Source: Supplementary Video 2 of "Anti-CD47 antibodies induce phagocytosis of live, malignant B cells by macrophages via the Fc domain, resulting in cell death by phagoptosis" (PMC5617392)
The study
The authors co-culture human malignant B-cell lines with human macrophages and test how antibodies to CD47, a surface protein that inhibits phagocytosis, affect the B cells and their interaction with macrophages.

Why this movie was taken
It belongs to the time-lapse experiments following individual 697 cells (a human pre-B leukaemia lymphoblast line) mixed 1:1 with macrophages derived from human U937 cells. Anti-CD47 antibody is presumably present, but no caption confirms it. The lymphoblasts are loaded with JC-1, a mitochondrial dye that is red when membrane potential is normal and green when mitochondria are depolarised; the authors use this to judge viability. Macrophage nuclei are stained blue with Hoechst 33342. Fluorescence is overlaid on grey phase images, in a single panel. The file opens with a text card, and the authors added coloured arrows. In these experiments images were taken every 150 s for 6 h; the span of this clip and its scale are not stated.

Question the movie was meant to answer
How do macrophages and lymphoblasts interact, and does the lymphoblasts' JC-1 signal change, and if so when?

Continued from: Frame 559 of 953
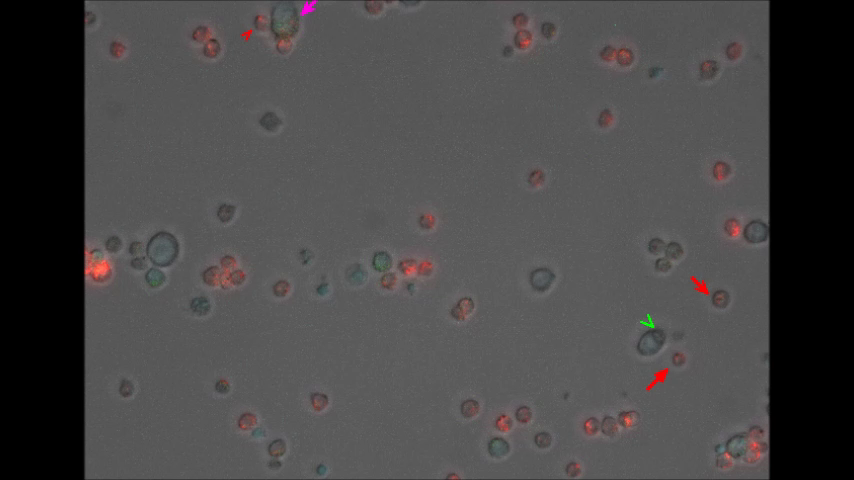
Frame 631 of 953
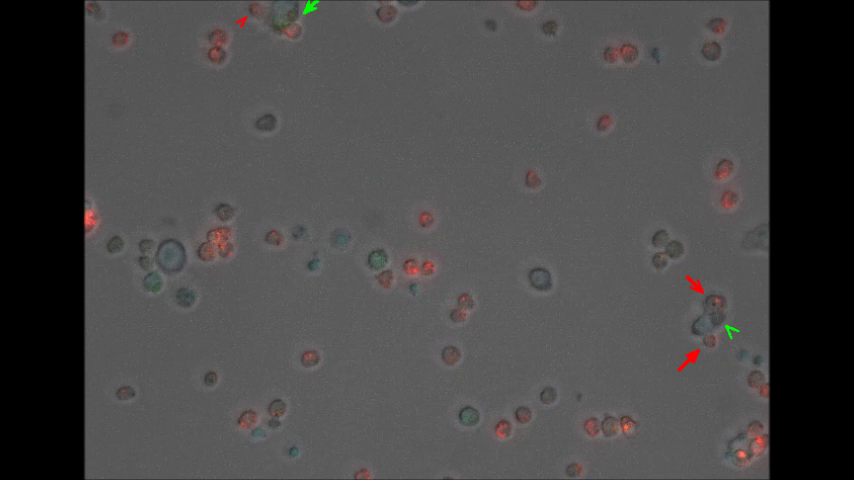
The macrophage carrying the open-arrowhead cell has moved on to new prey, now touching both thick-arrowed lymphoblasts. It stretches into a spindle, then within one acquired image step (about 150 s at the stated cadence) shifts and contracts between them. The lower lymphoblast shifts with it by a similar distance, so it is probably already bound or tethered. Both still show JC-1 aggregates and recognisable outlines, giving polarised targets at contact, before any visible engulfment. The dark, rounded compartment stays with the macrophage throughout, which supports a phagosome, though a tightly bound cell would travel too.

In the top macrophage, JC-1 monomer signal strengthens in a patch on the side of its earlier meals, and the authors recode its thick arrow accordingly. This fits mitochondrial depolarisation after uptake, although a mixed-signal lymphoblast overlapped that edge, so the source is not certain.

The right-centre macrophage extends and retracts a tail; the right-edge one pales, by spreading or leakage, without its neighbour.

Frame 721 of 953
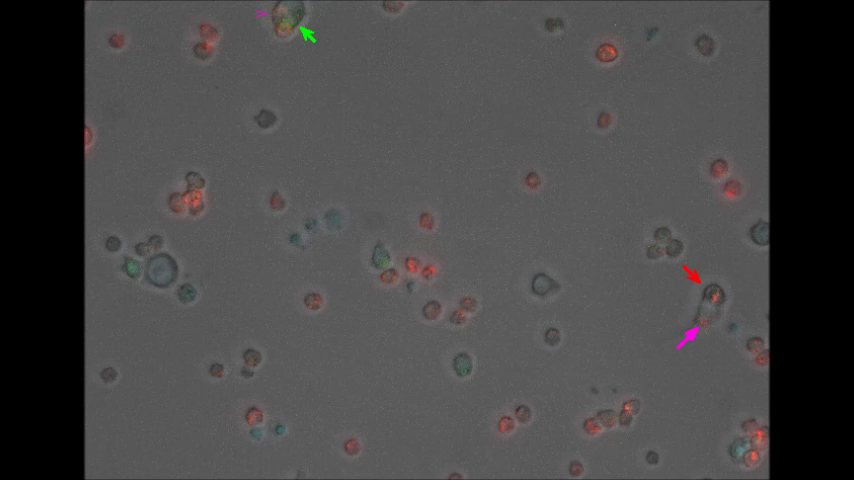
The right-hand macrophage has probably begun engulfing the lower thick-arrowed lymphoblast, a target followed from free and polarised through contact. The macrophage stretches into a pale, spread body with this cell pressed to its tail; within one image step (about 150 s at the stated cadence) the lymphoblast loses its round outline, yet specks of JC-1 aggregate signal persist there. An actin-driven cup closing over a still-energised cell would fit, though a thin lamella overlapping it could look similar. The upper lymphoblast stays distinct and energised at the other end. The presumed phagosome is no longer distinguishable, perhaps hidden or changed in shape.

The top macrophage probably takes in another lymphoblast, the one at its left edge. Aggregate signal persists inside its contour while monomer signal fills the opposite side, consistent with meals at different stages, although overlap remains possible.

The right-edge macrophage regains its rim, so its paling was spreading, not leakage. At upper right, two lymphoblasts stack into one bright profile without a macrophage, again showing why disappearance alone is weak evidence.

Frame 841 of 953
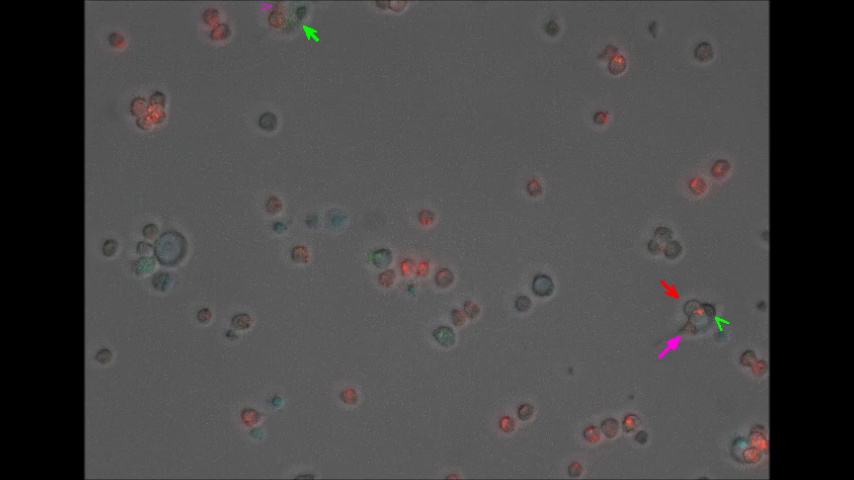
The right-hand macrophage gathers its body around the upper thick-arrowed lymphoblast while its mitochondria are still energised, but has probably not finished taking it in. The two first share one rounded contour over a thin trailing tail. In the last two images the lymphoblast bulges out again as a pale, round body, its JC-1 aggregates clustered where it meets the macrophage, and the authors still mark it as live. The cup may have stalled, or the cell may only have lain over the macrophage. Aggregate signal persists throughout, about 15 min at the stated cadence, so close wrapping does not quickly collapse the potential. A dark rounded body, which the authors mark as the open-arrowhead cell, reappears on the other side, consistent with an earlier phagosome. The lower lymphoblast remains a narrow, aggregate-speckled profile at the tail.

The top macrophage's latest probable meal, the lymphoblast with the small notched arrowhead, does not re-emerge. Its aggregate signal stays within the contour as a diffuse patch, roughly half as strong as when the cell was free. The sharply rimmed, energised lymphoblast just below it is a different cell that has ridden this edge throughout, apparently outside. The macrophage itself becomes pale, by spreading or leakage, leaving monomer signal and a small dark body, perhaps an earlier target.

The stacked upper-right pair separates, and the energised quartet travels together, supporting lymphoblast adhesion.

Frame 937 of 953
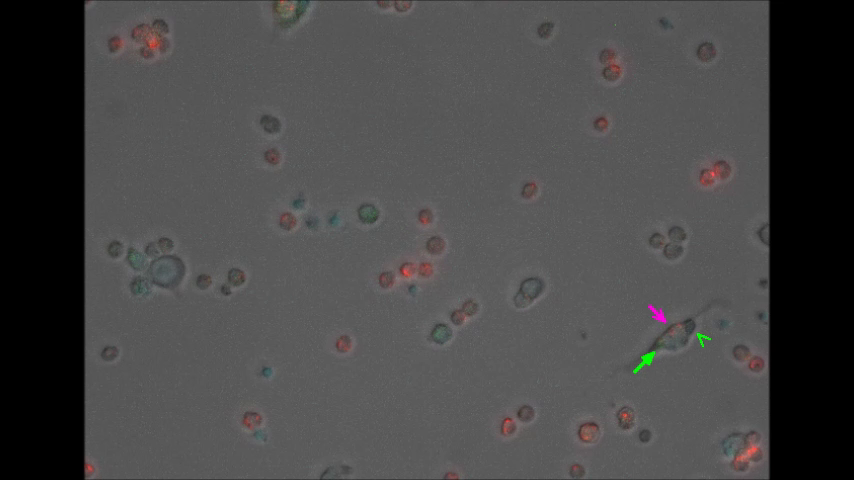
The right-hand macrophage now gives the best-ordered case of uptake before depolarisation. Around the lower thick-arrowed lymphoblast, JC-1 aggregate specks persist, then disappear as monomer signal appears there about 27 min after its outline was lost, at the stated cadence. Mitochondria in an enclosed cell probably fail as its phagosome acidifies and digestion begins, although no pH or lysosome marker tests this. The upper lymphoblast, which still bulges out at first, merges into the macrophage's contour within about 5 min, probably completing its uptake; its aggregates then scatter and weaken without disappearing, so its depolarisation is incomplete. The dark open-arrowhead body stays at one end as the loaded macrophage elongates and extends processes from both ends.

The right-centre macrophage spreads against its aggregate-poor neighbour and seems to cover it, but in the last image that cell bulges out again with a few aggregate specks at the junction, so its uptake is unproven. The top macrophage regains a firm outline, favouring spreading over leakage, and the energised lymphoblast from its edge now lies within that outline with aggregates intact, a possible new meal or an overlap.

Free lymphoblasts mostly keep their aggregates, arguing against general dye loss or phototoxicity. Monomer signal is less specific: it is also strong in a round macrophage at left whose meal, if any, was not seen.

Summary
Macrophages engulf lymphoblasts by spreading actin-driven membrane around them; anti-CD47, presumably present, would remove the SIRPα brake. JC-1 reports the targets' mitochondrial potential. The cells are visible from frame 91 as 48 images, each held for 18 movie frames, so the clip spans about 2 h at 150 s per image.

Most lymphoblasts began energised and free, and a few lacked aggregates. One macrophage probably lysed by frame 217, and contacts produced no clear meal until about 40 min (frame 379), when the right-hand macrophage probably took the aggregate-poor open-arrowhead cell. The top macrophage probably took two energised lymphoblasts at about 45 and 60 min (frames 415 to 523); monomer signal then strengthened inside it by frame 631, and a third energised lymphoblast entered its contour at about 80 min (by frame 721) and did not re-emerge. The right-hand macrophage contacted two energised lymphoblasts by about 75 min. It probably enclosed the lower one at about 85 min (by frame 721); the upper one, wrapped but bulging out again at 841, merged into it only near 108 min (by frame 937). By frame 937, near 2 h, the lower one showed monomer signal while the upper one retained weak aggregates. Most unengulfed lymphoblasts stayed polarised.

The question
Partly answered. Macrophages spread, probe, touch and probably engulf lymphoblasts, sometimes several in succession, although many contacts lead nowhere. In the best-followed case, the lower thick-arrowed lymphoblast is free and polarised (253 to 523), contacted while polarised (631), loses its outline with aggregates persisting (721), and shows monomer signal about 27 min later (937). The upper one depolarises only partly. Frames 415 to 841 offer weaker support from the top macrophage. The order therefore favours uptake first. Cup closure is never resolved, and overlap can mimic uptake, since covered cells bulged out again at 841 and 937. Monomer signal is not specific to eaten cells: it also rose in a macrophage with no observed meal and, more weakly, elsewhere in the field. Death is inferred from JC-1, and without an antibody-free control CD47's role is untested here.

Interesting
1. Feeding is uneven. The right-hand and top macrophages probably ate three cells each, whereas the lower-right one sat among energised lymphoblasts throughout (253 to 937) without clearly eating any. Serial meals are known from antibody-coated B-lymphoma cells, where one mouse macrophage took five in about 15 min (PMC4622648). Macrophages may differ in SIRPα, Fc receptors or activation. Moderately sure; sort by receptor level, then count meals per cell, with and without antibody.

2. An aggregate-poor cell is eaten too: the open-arrowhead lymphoblast, which the authors mark with their code for death from the start. The right-centre macrophage also covers an aggregate-poor neighbour, but that cell bulges out again at 937. Clearance of dying cells may run alongside live-cell uptake. Moderately sure of the first uptake, unsure that these cells were dying; add annexin V and a viability dye before mixing, and block phosphatidylserine.

3. Lymphoblast clusters travel together and keep their potential, and I saw no cell taken from the quartet, or from the large cluster before it left the field. Adhesion might shield cells, or macrophages simply rarely reached them; antibody crosslinking could also cause clustering. Sure of cohesion, speculative about protection; compare Fab with whole antibody, and dispersed with clustered targets.

